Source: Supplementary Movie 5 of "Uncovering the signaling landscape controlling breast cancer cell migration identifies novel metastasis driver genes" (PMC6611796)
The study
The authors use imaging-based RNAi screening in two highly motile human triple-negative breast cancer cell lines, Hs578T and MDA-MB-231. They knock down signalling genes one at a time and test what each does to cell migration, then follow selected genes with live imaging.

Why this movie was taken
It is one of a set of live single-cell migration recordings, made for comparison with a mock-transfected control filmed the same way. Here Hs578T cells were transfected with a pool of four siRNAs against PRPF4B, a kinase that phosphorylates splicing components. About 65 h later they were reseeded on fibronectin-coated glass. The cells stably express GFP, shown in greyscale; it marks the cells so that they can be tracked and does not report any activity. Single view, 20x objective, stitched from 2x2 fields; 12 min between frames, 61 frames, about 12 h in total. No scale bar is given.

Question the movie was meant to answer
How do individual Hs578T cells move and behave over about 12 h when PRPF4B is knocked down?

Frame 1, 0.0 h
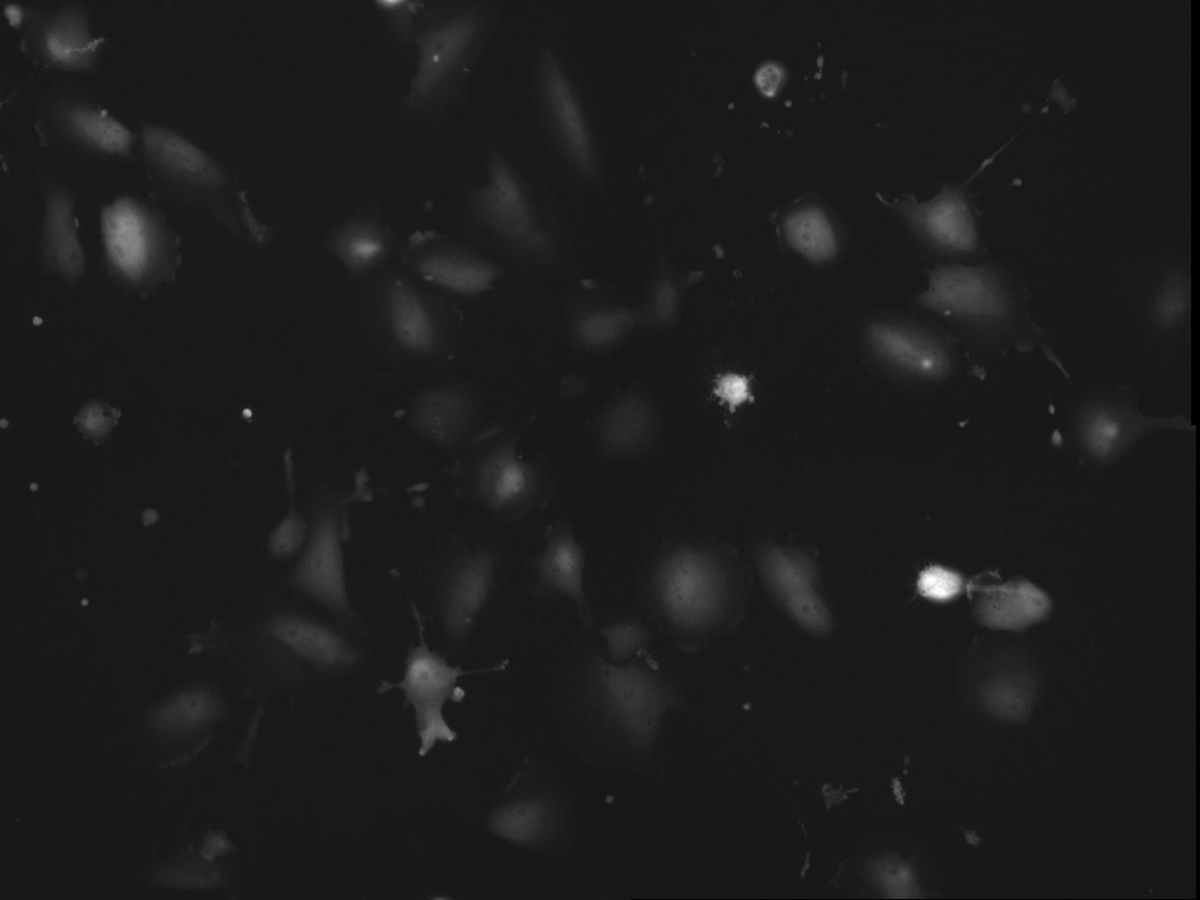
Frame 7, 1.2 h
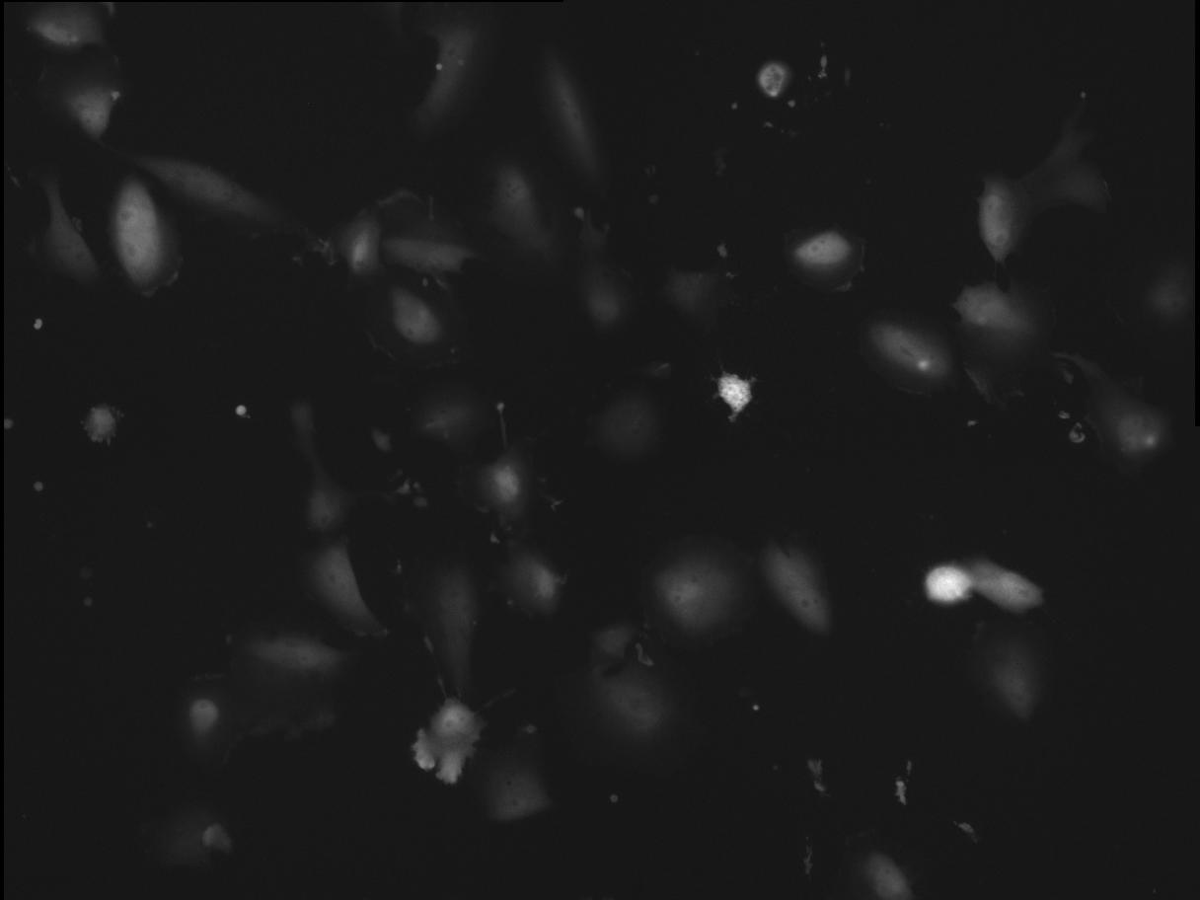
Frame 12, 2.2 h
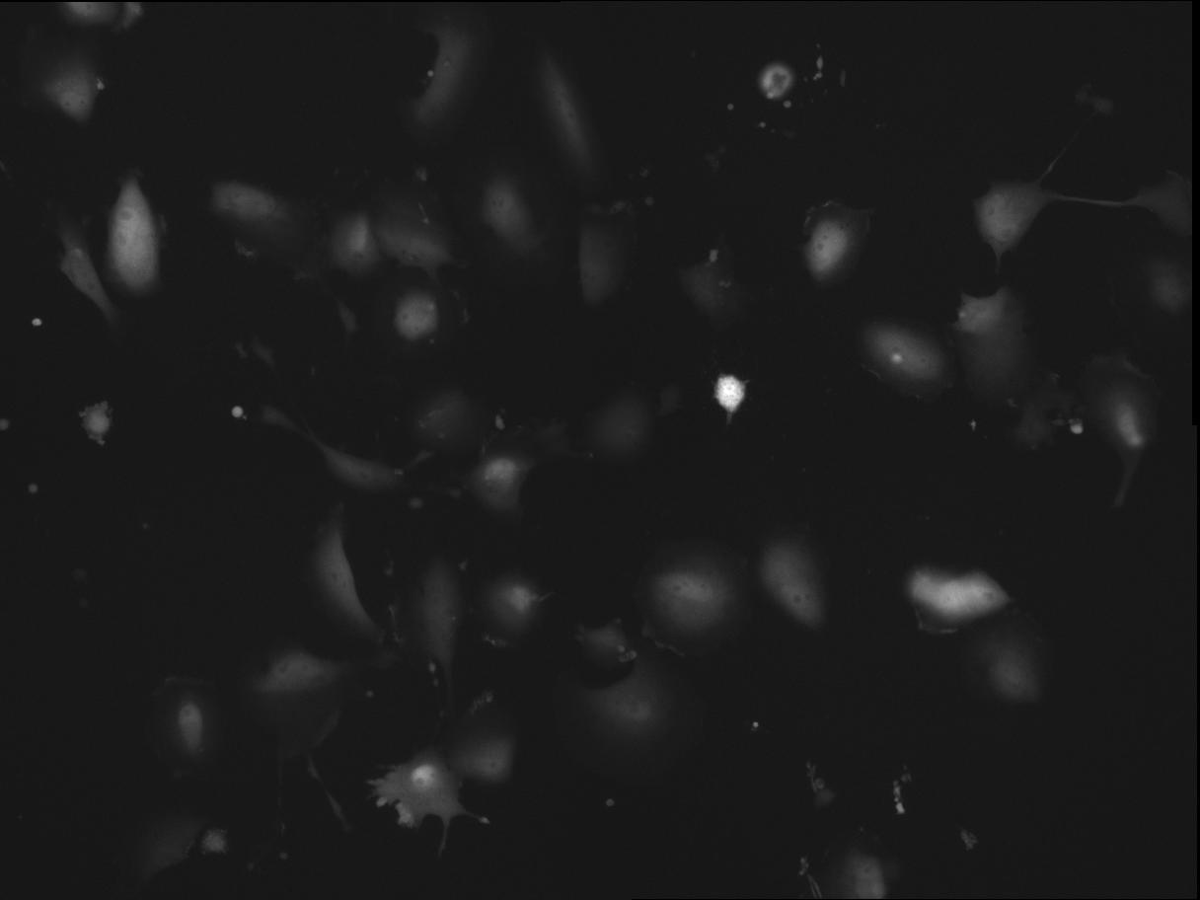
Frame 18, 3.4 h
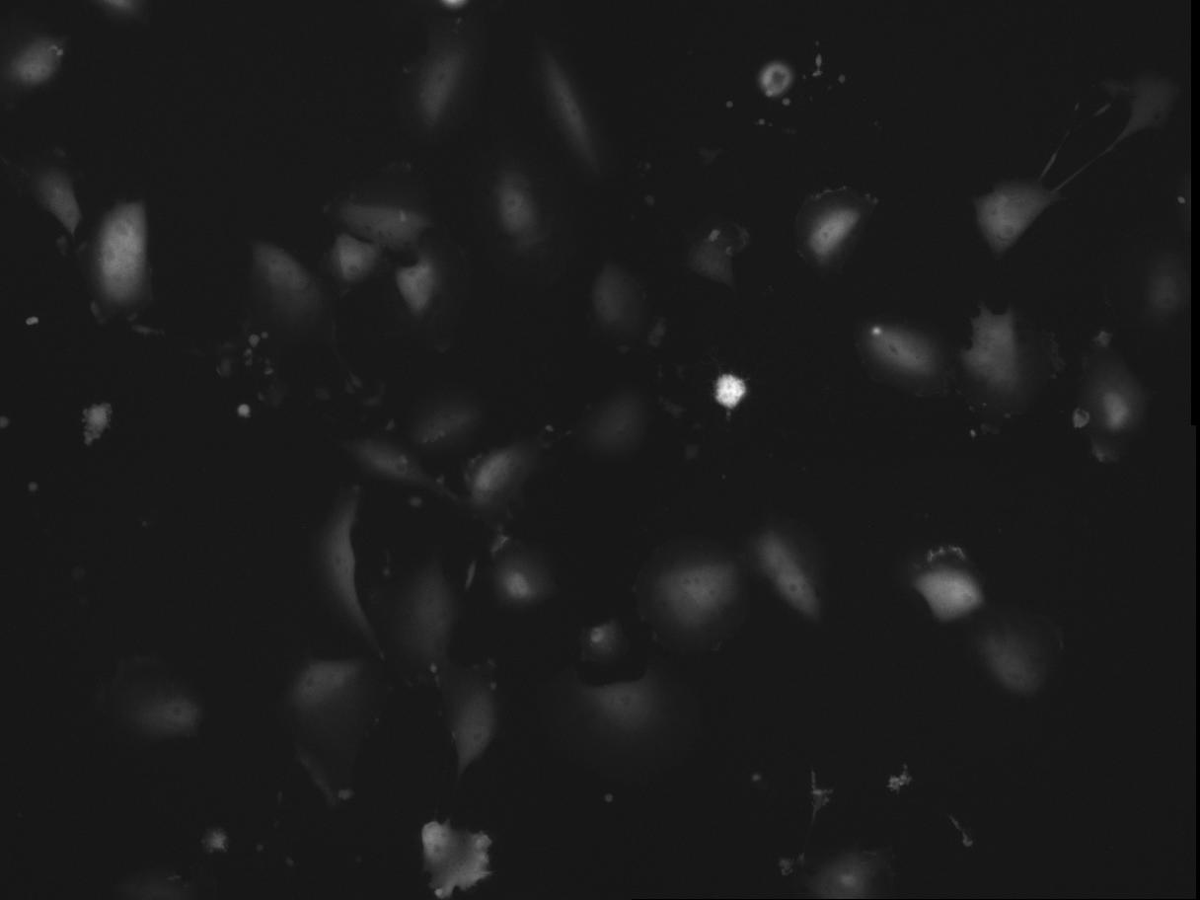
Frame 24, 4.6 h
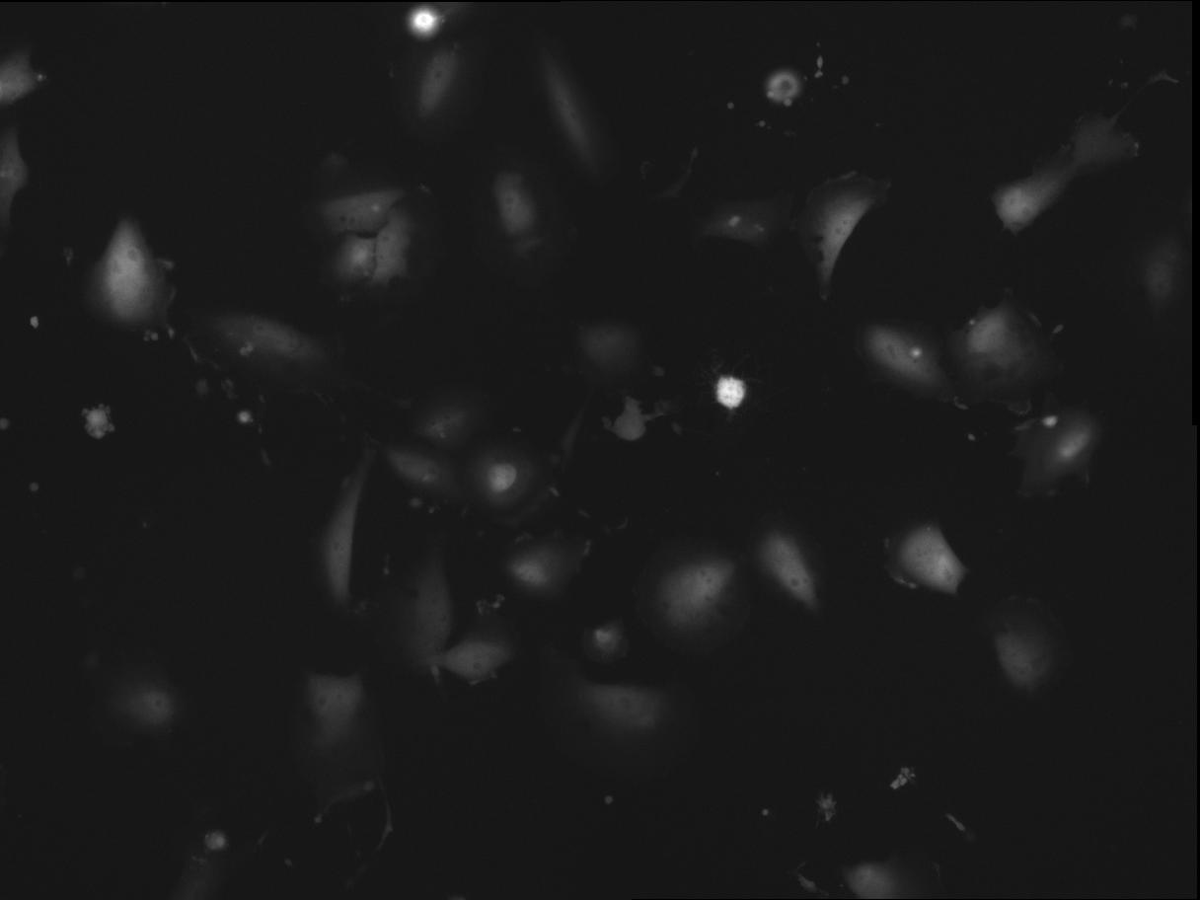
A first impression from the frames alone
A bright GFP spot tours the spindle cell from end to end and back before the cell collapses. Frames: at 0.0-1.2 h a compact bright spot sits near the lower-right end. It passes the middle by about 1.6-2.2 h, reaches the extreme upper-left tip at 3.0-3.6 h, returns along the upper side by 4.0-4.4 h and lies near mid-cell from 4.6 to 6.0 h. The cell body hardly moves meanwhile, and it rounds up abruptly by 6.4 h. The notes do not mention the spot. Inference: it could be a cell fragment or bleb carried on the dorsal surface by actin flow, an engulfed GFP-rich body moved on microtubules, or a thick cytoplasmic mound. Flow that reverses in a stationary cell would mean internal polarity is switching without travel. A link to the collapse is only a guess.

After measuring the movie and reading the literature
Glowing speck makes one loop over a cell
In one cancer cell, a small bright particle travelled once around the cell centre over about five hours while the cell stayed almost still; it was probably debris carried on the cell's upper side, but its exact location, its cause and any link to the cell's later rounding were not tested.

The boldest claim kept is small: one particle on one cell, in one of six Hs578T movies examined, made one loop. What carried it, whether it was inside or outside, and whether it mattered to the cell were not tested, and cannot be with a single GFP channel and no z-stack.

The spot is real. It is one compact object, followed in all 31 frames over 6 h on a cell that hardly moves. It goes from the lower-right end along the lower side to the upper-left tip, then returns along the upper margin. The return is on the other flank, so the first reader's reversal is really a loop. The net angle about the cell centre is about 380 degrees, or 314-329 degrees if the last noisy stretch near the centre is left out. The nuclear outline cannot be seen; the path encloses the nucleolus but passes close to it, so it probably crosses above the nucleus. The nucleolus turned only about 20 degrees.

An accidental refocus at frame 16 gives its height. Debris on the glass blurred, while nucleolus and spot sharpened, placing the spot near nucleolus height or above. This is one frame. The quadrant-wide sharpness and a neighbour's lamella did not change, and fitted spot brightness is not constant over the movie (CV 0.20). Debris on the dorsal side is my preferred reading at 0.6; an engulfed body remains at 0.28.

Carried particles are ordinary here: two more cells in this movie and two spots in the mock control. They are not specific to the knockdown. The automatic search recovered the known loop, but it is noisy: 6 of 97 tracks in five other movies passed 270 degrees, two viewed were false, four were not viewed. Two mock tracks reached -265 and +256 degrees, and the search missed one obvious mock spot. A loop in control cells is therefore not excluded. Other tracks turn both ways, so there is no sign of handedness.

The link to collapse is unsupported: 1 of 3 viewed spot-bearing cells in this movie rounded up.

Figure 3, the figure for this experiment, shows only speeds and whole-cell tracks. The passages and supplement text searched do not mention the particle; supplement pages were not viewed as images.

The nearest paper, PMC12387757, already reports dorsal beads and chance debris circling in isolated Caco-2 carcinoma cells. What remains new is one slower, halting loop in a spindle-shaped breast cancer cell. The next test is beads with actin and membrane markers on stationary knockdown and stationary control cells.

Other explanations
Engulfed body or large phagosome moved inside the cell: about 0.28. Fits the height and the pauses near the cell centre. Against: the spot reaches the visible cell edge at frames 19-22. Not excluded.

Thick cytoplasmic mound or bleb: about 0.06. Against: sharply bounded, persistent, crosses the whole cell.

Whole-nucleus or whole-cell rotation: about 0.03. Nucleolar slit about 20 deg against 380 for the spot.

Floating debris or several particles in turn: about 0.02. One smooth track on one cell in all 31 frames.

Drift or focus making the path: <0.01. Measured relative to the cell centroid.

Directed swirling against two unrelated back-and-forth shifts that happen to close a loop: undecided with n = 1. Other tracks turn both ways (main: 4 above +90 deg, 2 below -90; mock: 3 and 2), and many are short or unreliable. No handedness is shown.

Spot predicting collapse: not supported. In the main movie 1 of 3 viewed spot-bearing cells rounded up; the cells of checks did not, although the a check cell became more compact late. The mock spot-bearing cells viewed did not round while followed. Too few for a test, and other rounded cells were not scored for spots.

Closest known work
PMC12387757 (eLife 2025; passages opened; its videos not viewed). Isolated Caco-2 carcinoma cells: beads on the dorsal surface rotate and move centripetally, and chance fluorescent debris circulates at about 190-400 deg/h with a dorsal actomyosin ring; nuclear rotation (about 50 deg/h on average) also occurs on fibronectin. Same: a particle going round the centre of a non-migrating carcinoma cell, faster than the nucleus. What is left as new: only the cell type and pattern, one loop in one spindle-shaped Hs578T cell, averaging about 63 deg/h with pauses, nucleolus turning about 20 deg. Viewing side unknown, so handedness cannot be compared.

PMC5299216 (abstract only): bead carried rearward on 3T3 lamellipodia; same class, linear.

PMC2518865 (abstract only): particles carried along actin-rich protrusions; different place.

PMC6432717 (abstract only): chiral actin swirling in confined fibroblasts; no cargo orbit in the abstract.

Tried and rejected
Reversing shuttle: rejected, return is on the other flank. Nuclear rotation as carrier: rejected. Automatic loop search: recovers the known loop (376 deg, 31 frames), so it can find a true case, but its false positives are clear: both siBUD31 calls viewed were debris or mislinks; four others not viewed. It also missed the bright mock spot of a check, so its negatives are weak. First mock track in a check started at a wrong coordinate and was discarded; redone in a check. The substrate reference in a check jumped between objects, so no drift correction is claimed.

